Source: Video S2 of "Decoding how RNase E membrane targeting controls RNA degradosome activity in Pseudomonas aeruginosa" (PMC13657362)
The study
RNase E is the core of the RNA degradosome, the main RNA-degrading machinery in many bacteria. It carries a short amphipathic helix, the membrane-targeting sequence (MTS). The authors compare full-length RNase E, RNase E without the MTS (ΔMTS), and a chimera in which the MTS is replaced by the helix of E. coli MinD, and test localization, dynamics, stress growth, virulence and RNA levels.

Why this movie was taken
It is one of three matching time-lapses, one per RNase E version. This one shows live P. aeruginosa PAO1 expressing RNase E ΔMTS-msfGFP from the native chromosomal locus (green); membranes are stained with FM4-64 (magenta). Exponentially growing cells lie on an agarose pad with diluted LB. Single merged panel, structured illumination microscopy, one frame every 5 s, 25 frames, clock 0 to 120 s. Scale bar 4 µm. The assignment to Video S2 is from file order.

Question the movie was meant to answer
How is RNase E without its MTS distributed in the cell, and does that distribution change over two minutes?

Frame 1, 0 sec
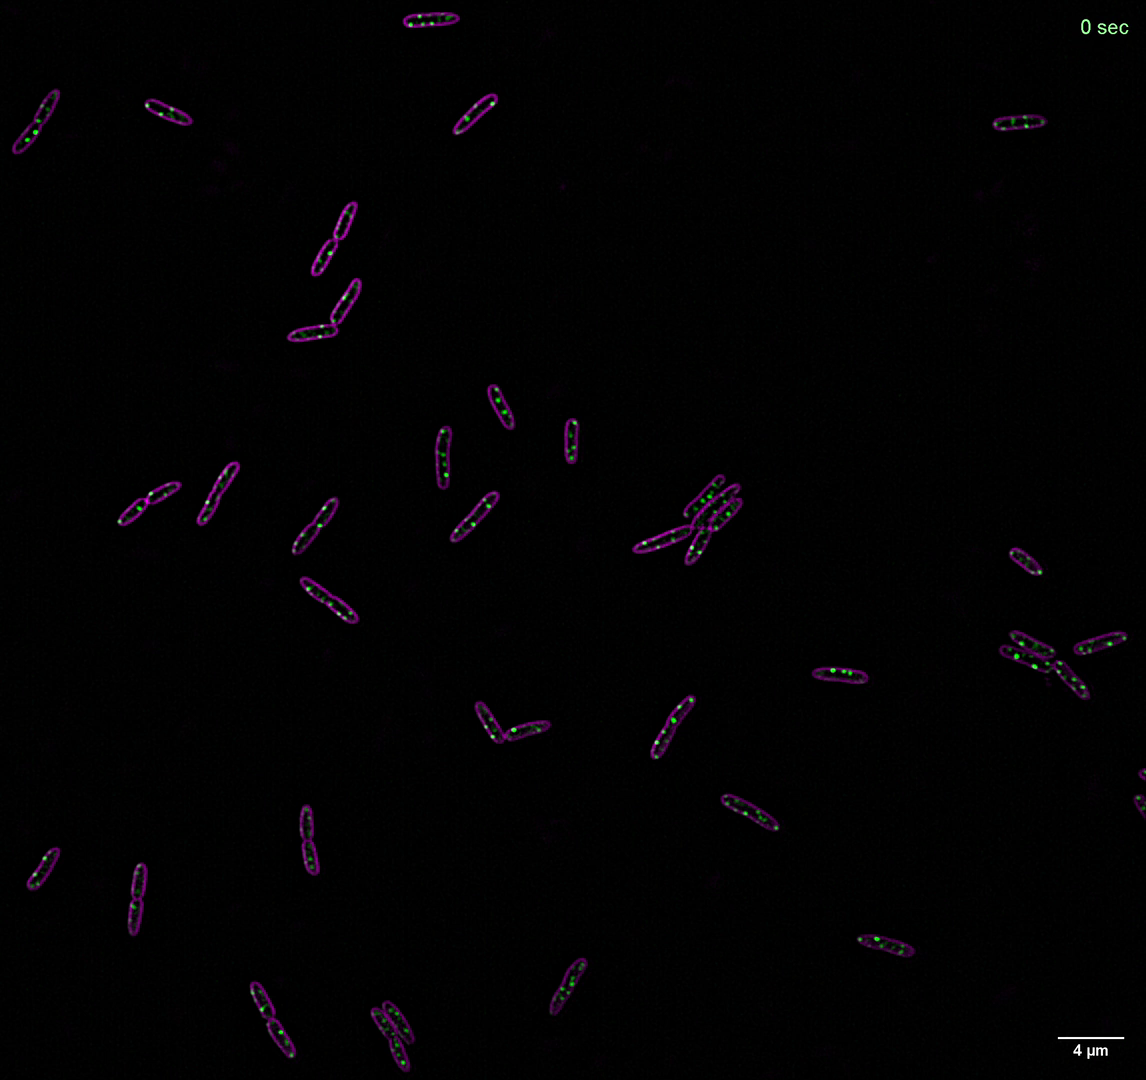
RNase E is the endonuclease that makes the first cuts in many bacterial mRNAs, and its disordered C-terminal region serves as the scaffold on which other degradosome proteins assemble. Normally the amphipathic MTS helix inserts into the inner leaflet of the cytoplasmic membrane, so decay works at the cell periphery, away from the nucleoid where transcripts are made. Here that anchor is deleted, and the native locus supplies the only RNase E, tagged with msfGFP. The movie asks where the untethered enzyme goes and how stable that arrangement is.

The cells are intact rods from a growing culture, several of them constricted at midcell or still joined as daughter pairs. RNase E ΔMTS has not spread evenly through the cytoplasm: a typical cell holds about five compact foci of unequal brightness, each about 0.2 µm across, over a weak, patchy background. Roughly a third lie well inside the FM4-64 outline, some strung along the long axis; the rest sit near poles or close to the envelope, which confinement in so narrow a cell could partly produce without binding. Clustering therefore does not need the MTS. In Caulobacter, cytoplasmic RNase E forms RNA-dependent condensates, and these foci may be similar, though one frame cannot show whether they move, exchange or dissolve.

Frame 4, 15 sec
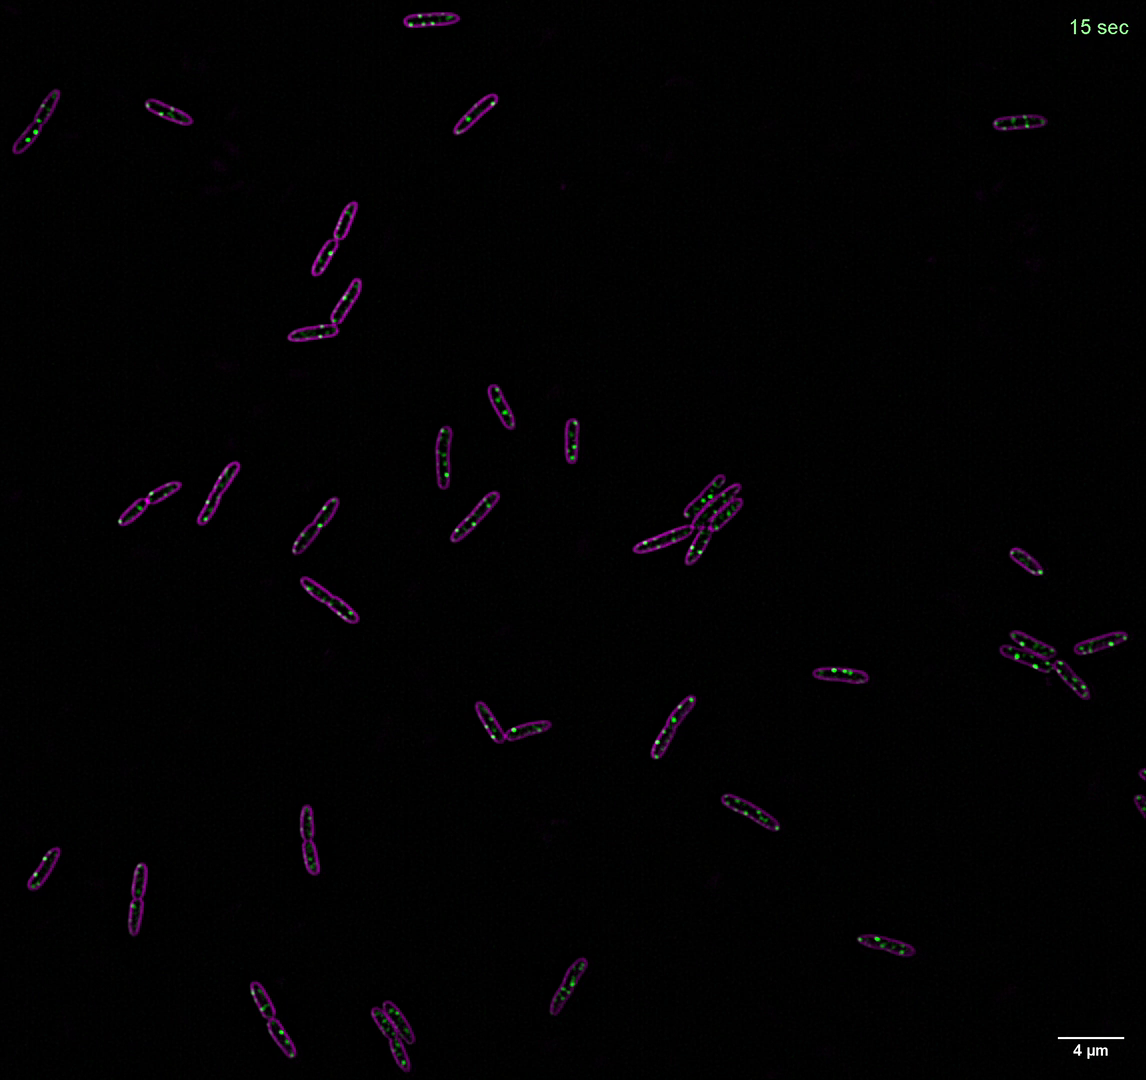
The RNase E ΔMTS foci hold their places for 15 s. In most cells the brightest foci, such as the pair in the short rod near the middle of the field and the one beside the division site of a constricted pair, stay within about a focus width of where they began, and I see no clear fusion, splitting or run along the cell. Freely diffusing protein would explore a cell this small in seconds or less, so these are probably large assemblies of many RNase E molecules with RNA and partner proteins, slowed by crowded cytoplasm and perhaps by the nucleoid. Lasting position therefore does not require the membrane anchor.

Weaker foci flicker from frame to frame, which could mean small assemblies shifting in depth or exchanging protein, but noise would look the same. A stable focus may still swap its molecules continuously; bleaching recovery would be needed to tell.

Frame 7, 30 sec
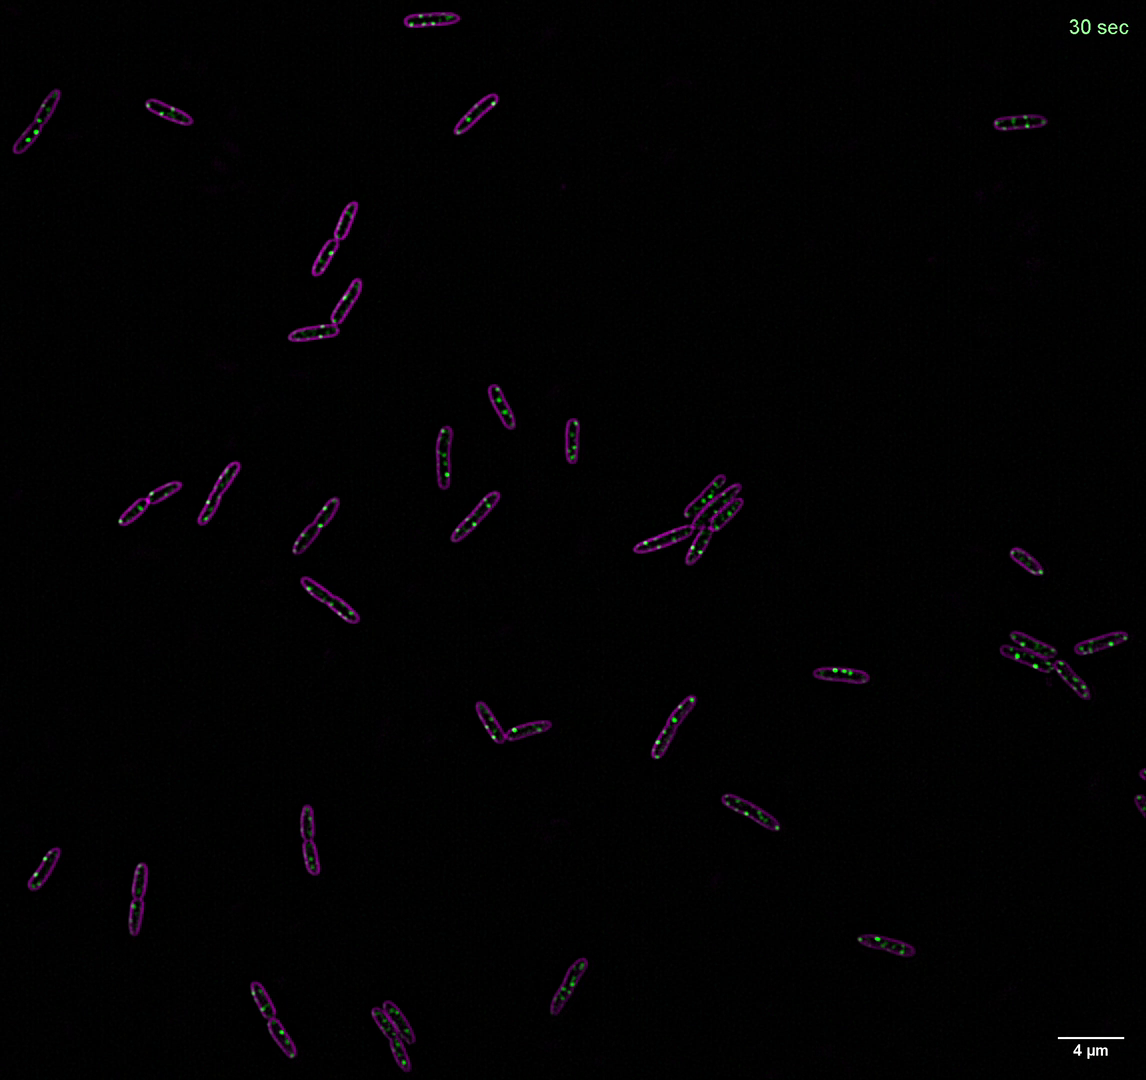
The RNase E ΔMTS foci keep the same arrangement for a second 15 s, so each cell has held much the same pattern for half a minute. The bright focus near the constriction of the elongated rod below the cluster of touching cells stays put, as do the several foci in its two halves. Strong foci elsewhere also hold their positions, and I can follow no fusion, splitting or passage across a division site. This strengthens the idea of large, slow assemblies rather than clusters that form and dissolve within seconds.

Brightness varies more than position: the focus near one pole of a short rod in the central group is weaker than at 15 s. Exchange of RNase E, a small shift in depth or bleaching could each explain that. Bacterial mRNAs typically last minutes, so 30 s is too short to tell whether a focus outlives the RNA that may hold it together.

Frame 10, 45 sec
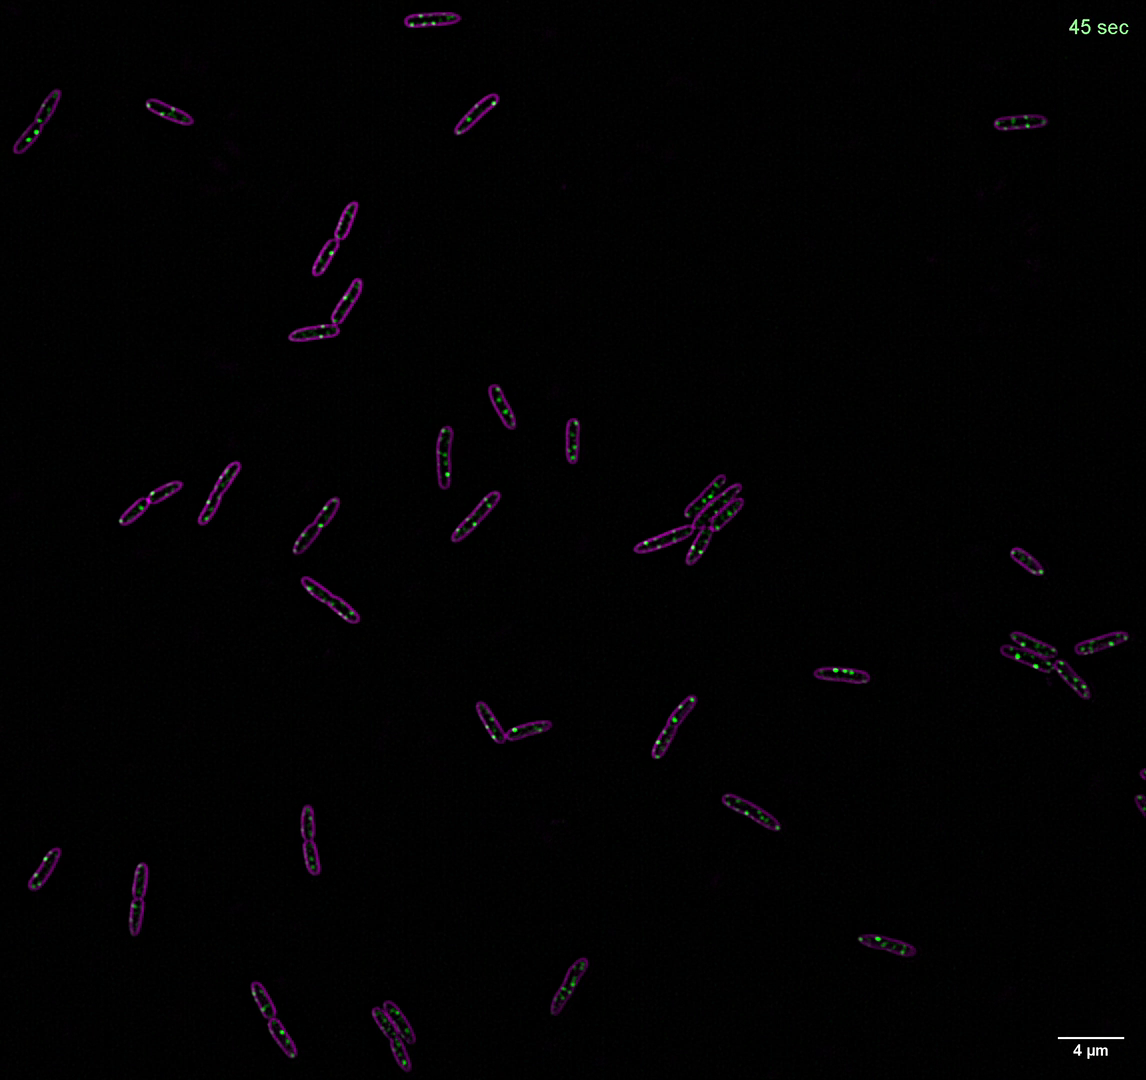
The RNase E ΔMTS foci did not visibly rearrange, so each cell has now kept essentially the same set for 45 s. The pair lying on the midline of the short central rod and the strong focus near one pole of the curved rod beside it remain within about a focus width of their places. I see no fusion, splitting or passage between daughter cells. One focus of the midline pair dims by about a quarter without moving, within the range over which it had already fluctuated.

Several of these steady foci lie well inside the FM4-64 outline, so side-wall attachment is unlikely to hold them, although in a flat view a midline focus could still touch the membrane above or below it. In other bacteria, large particles are caged by crowded cytoplasm and the nucleoid mesh, and that probably applies here. Binding to RNA still attached to the chromosome could restrain them too, but without a DNA or RNA label the movie cannot separate the two.

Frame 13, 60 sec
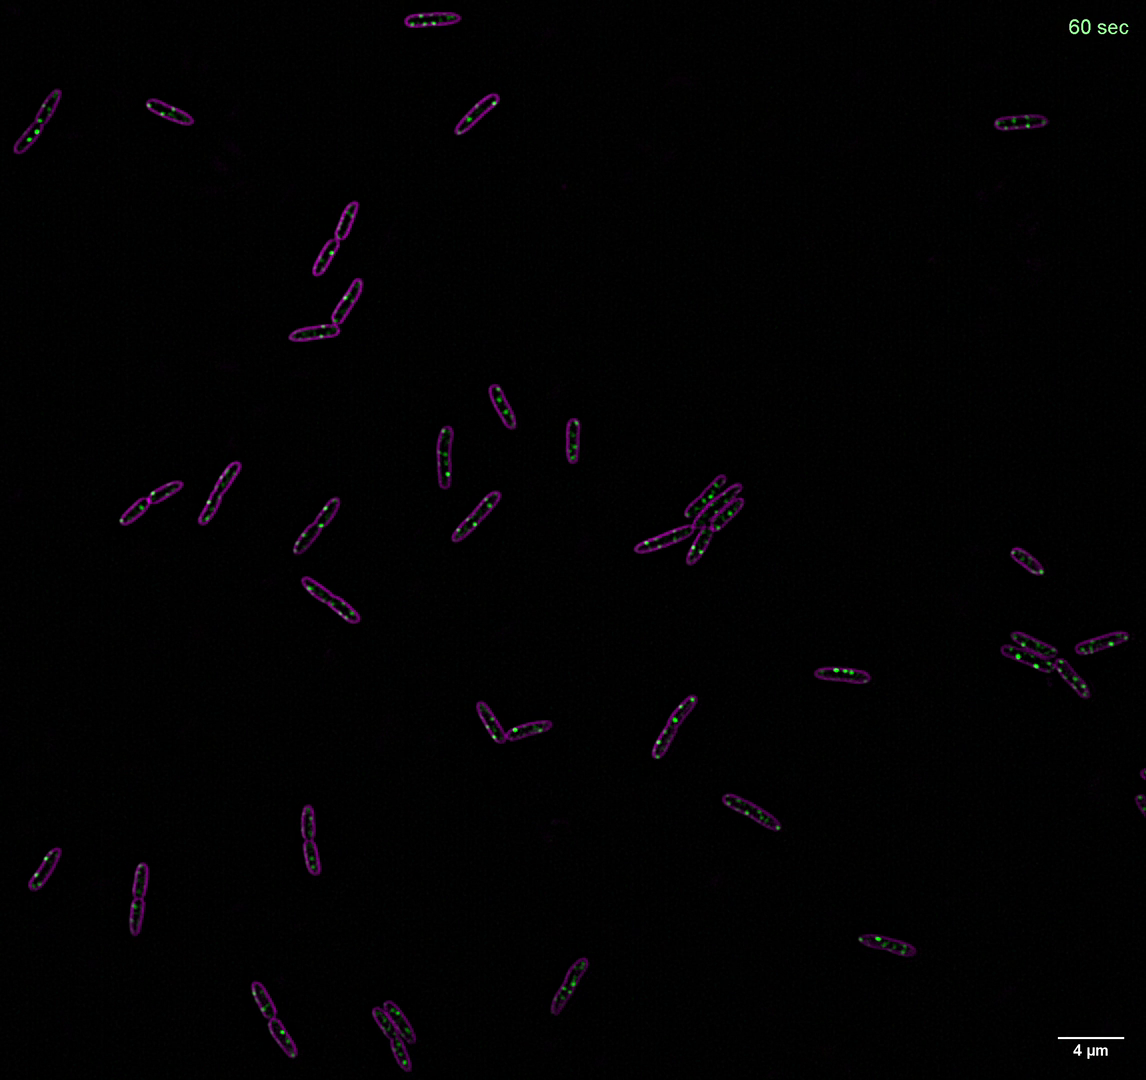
The RNase E ΔMTS foci kept their arrangement again, so the pattern has now lasted a full minute; a typical bright focus lies only about 30 nm from where it began, far less than its own width. The central focus of the elongated rod below the cluster of touching cells and the row along the short rod near the middle of the field hold their places. Near one pole of a neighbouring short rod, a focus dims without moving, which could be exchange, bleaching or a slight change in depth. Nearly all foci are losing signal slowly, about a fifth so far at the median, and FM4-64 fades too, so bleaching probably explains the shared part of the decline.

Bright and weak foci also persist side by side in the same cell. Liquid-like droplets would merge if they met, or the larger would grow at the expense of the smaller. I see neither, but particles this still hardly ever meet. In Sinorhizobium, fusion of two RNase E foci was followed over many minutes (PMC12691583), so one quiet minute does not exclude a liquid state.

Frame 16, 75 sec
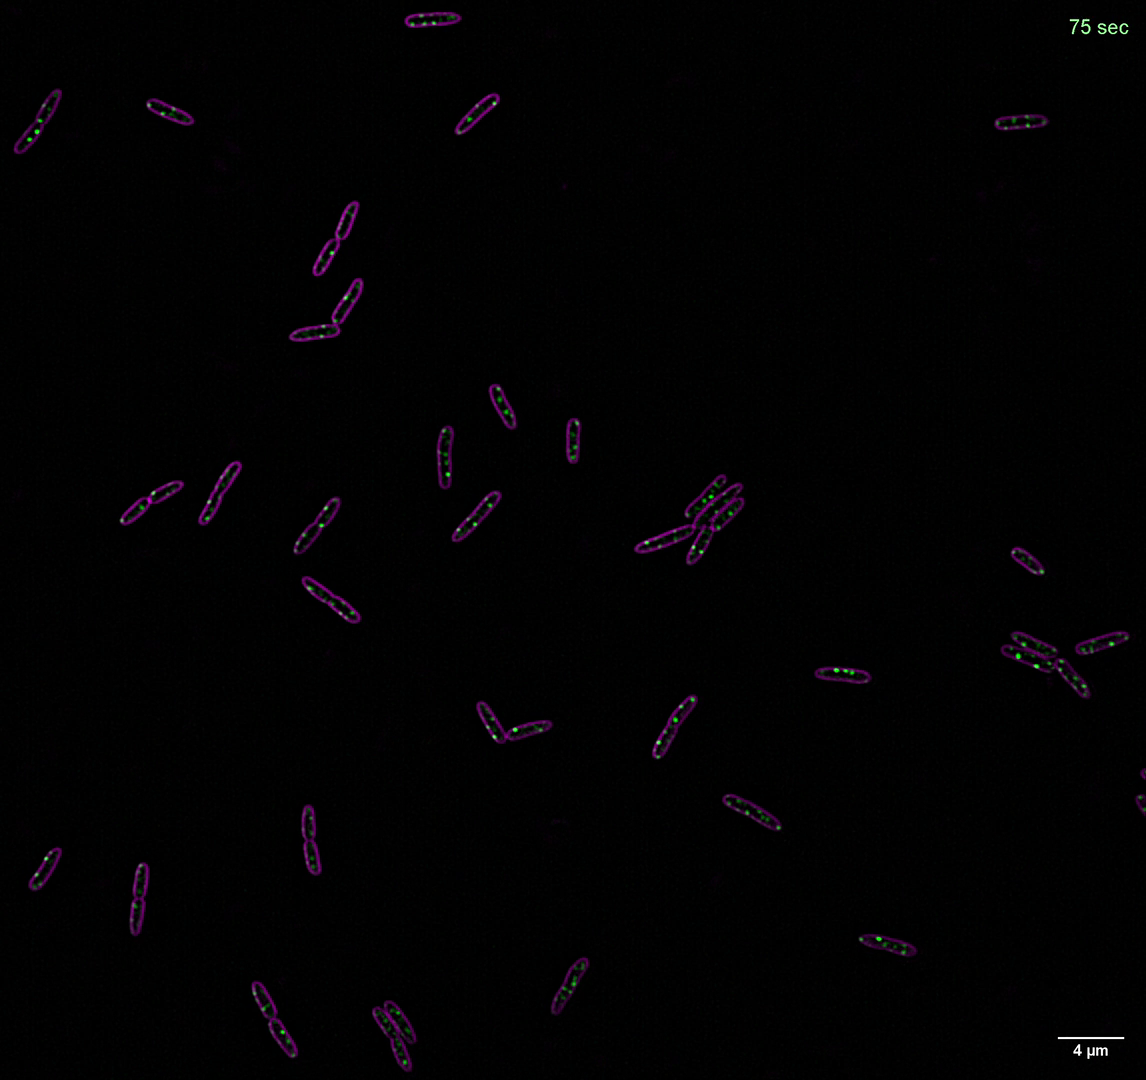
The RNase E ΔMTS foci kept their arrangement again, extending the stable pattern to 75 s. In the cluster of touching cells, two neighbouring foci near one pole of the lowest rod stay separate throughout, as does the row of three in the isolated rod between that cluster and the group farther right. These neighbours are about 0.4 to 0.7 µm apart and move only some tens of nanometres, so their separation shows slow, confined particles but does not test whether they would fuse on contact. Brightness changes only within the usual flicker.

The persistence argues against a close match with Caulobacter, where RNase E condensates are labile and dissolve as the RNA inside them is degraded (PMC7757671). Perhaps incoming RNA replaces what is cut, or the RNA is processed slowly, or protein contacts among degradosome partners hold the assembly together. The movie cannot distinguish these, and weak foci, which are hard to follow, may turn over faster.

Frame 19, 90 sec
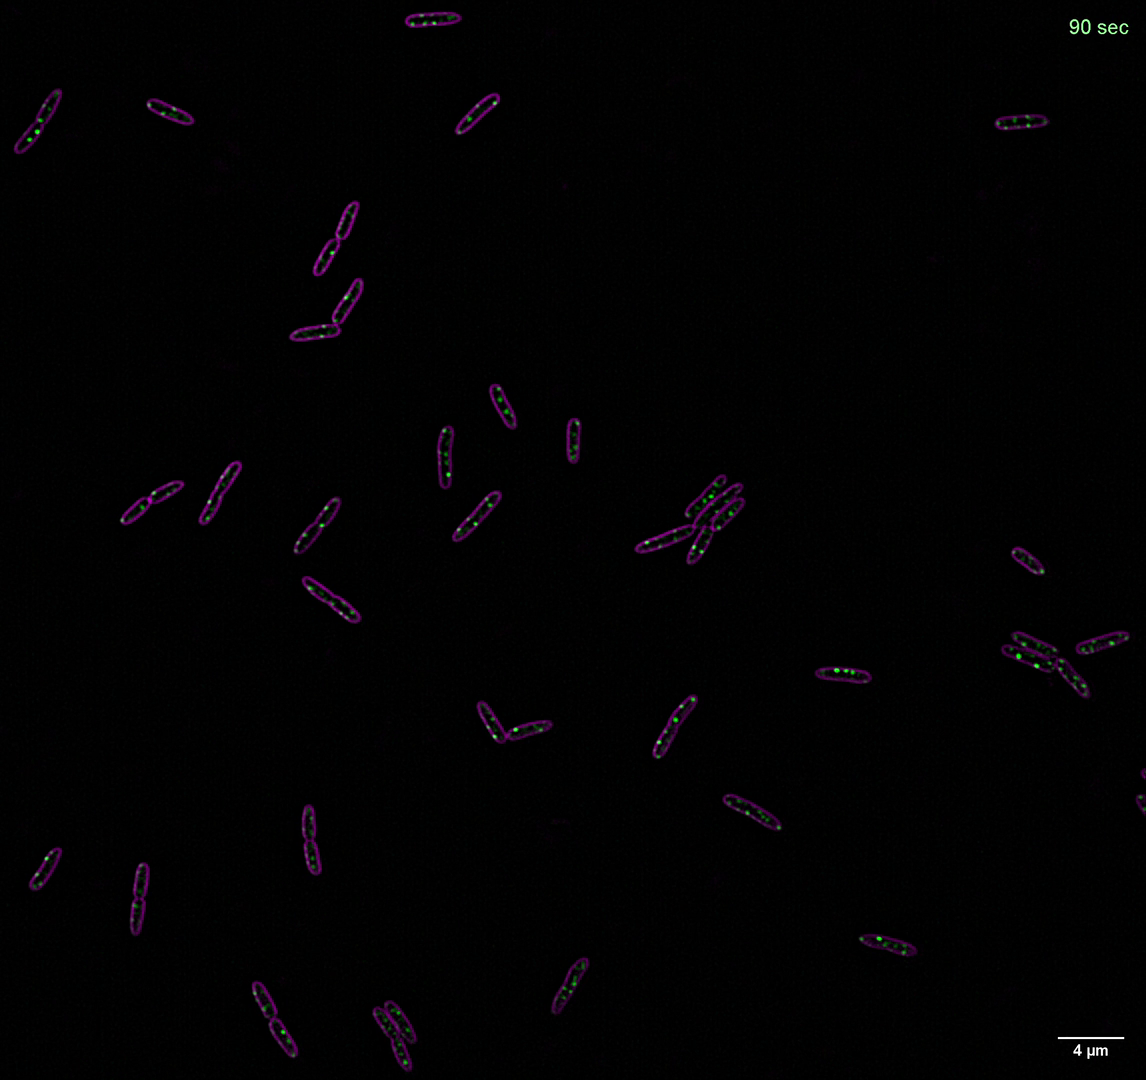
The RNase E ΔMTS foci again hold their places, so the pattern has lasted 90 s. The strong focus beside the constriction of the dividing rod left of the central group persists, as do the two neighbouring foci in the lowest rod of the touching cluster. I see no fusion, splitting or exchange between cell halves, and brightness changes stay within the usual flicker.

The state of the cytoplasm could also matter. In other bacteria, metabolism keeps the cytoplasm fluid for large particles, and it becomes glass-like when energy runs low. Stress from the pad or illumination could therefore slow these foci. A general shutdown is less likely to be the whole cause, because in the matching full-length movie, sampled at the same 5 s interval, the foci rearrange between successive frames. That motion is along the membrane, however, and does not report how fluid the interior is here. Nor does a steady focus reveal whether its RNase E is cutting RNA or merely stored.

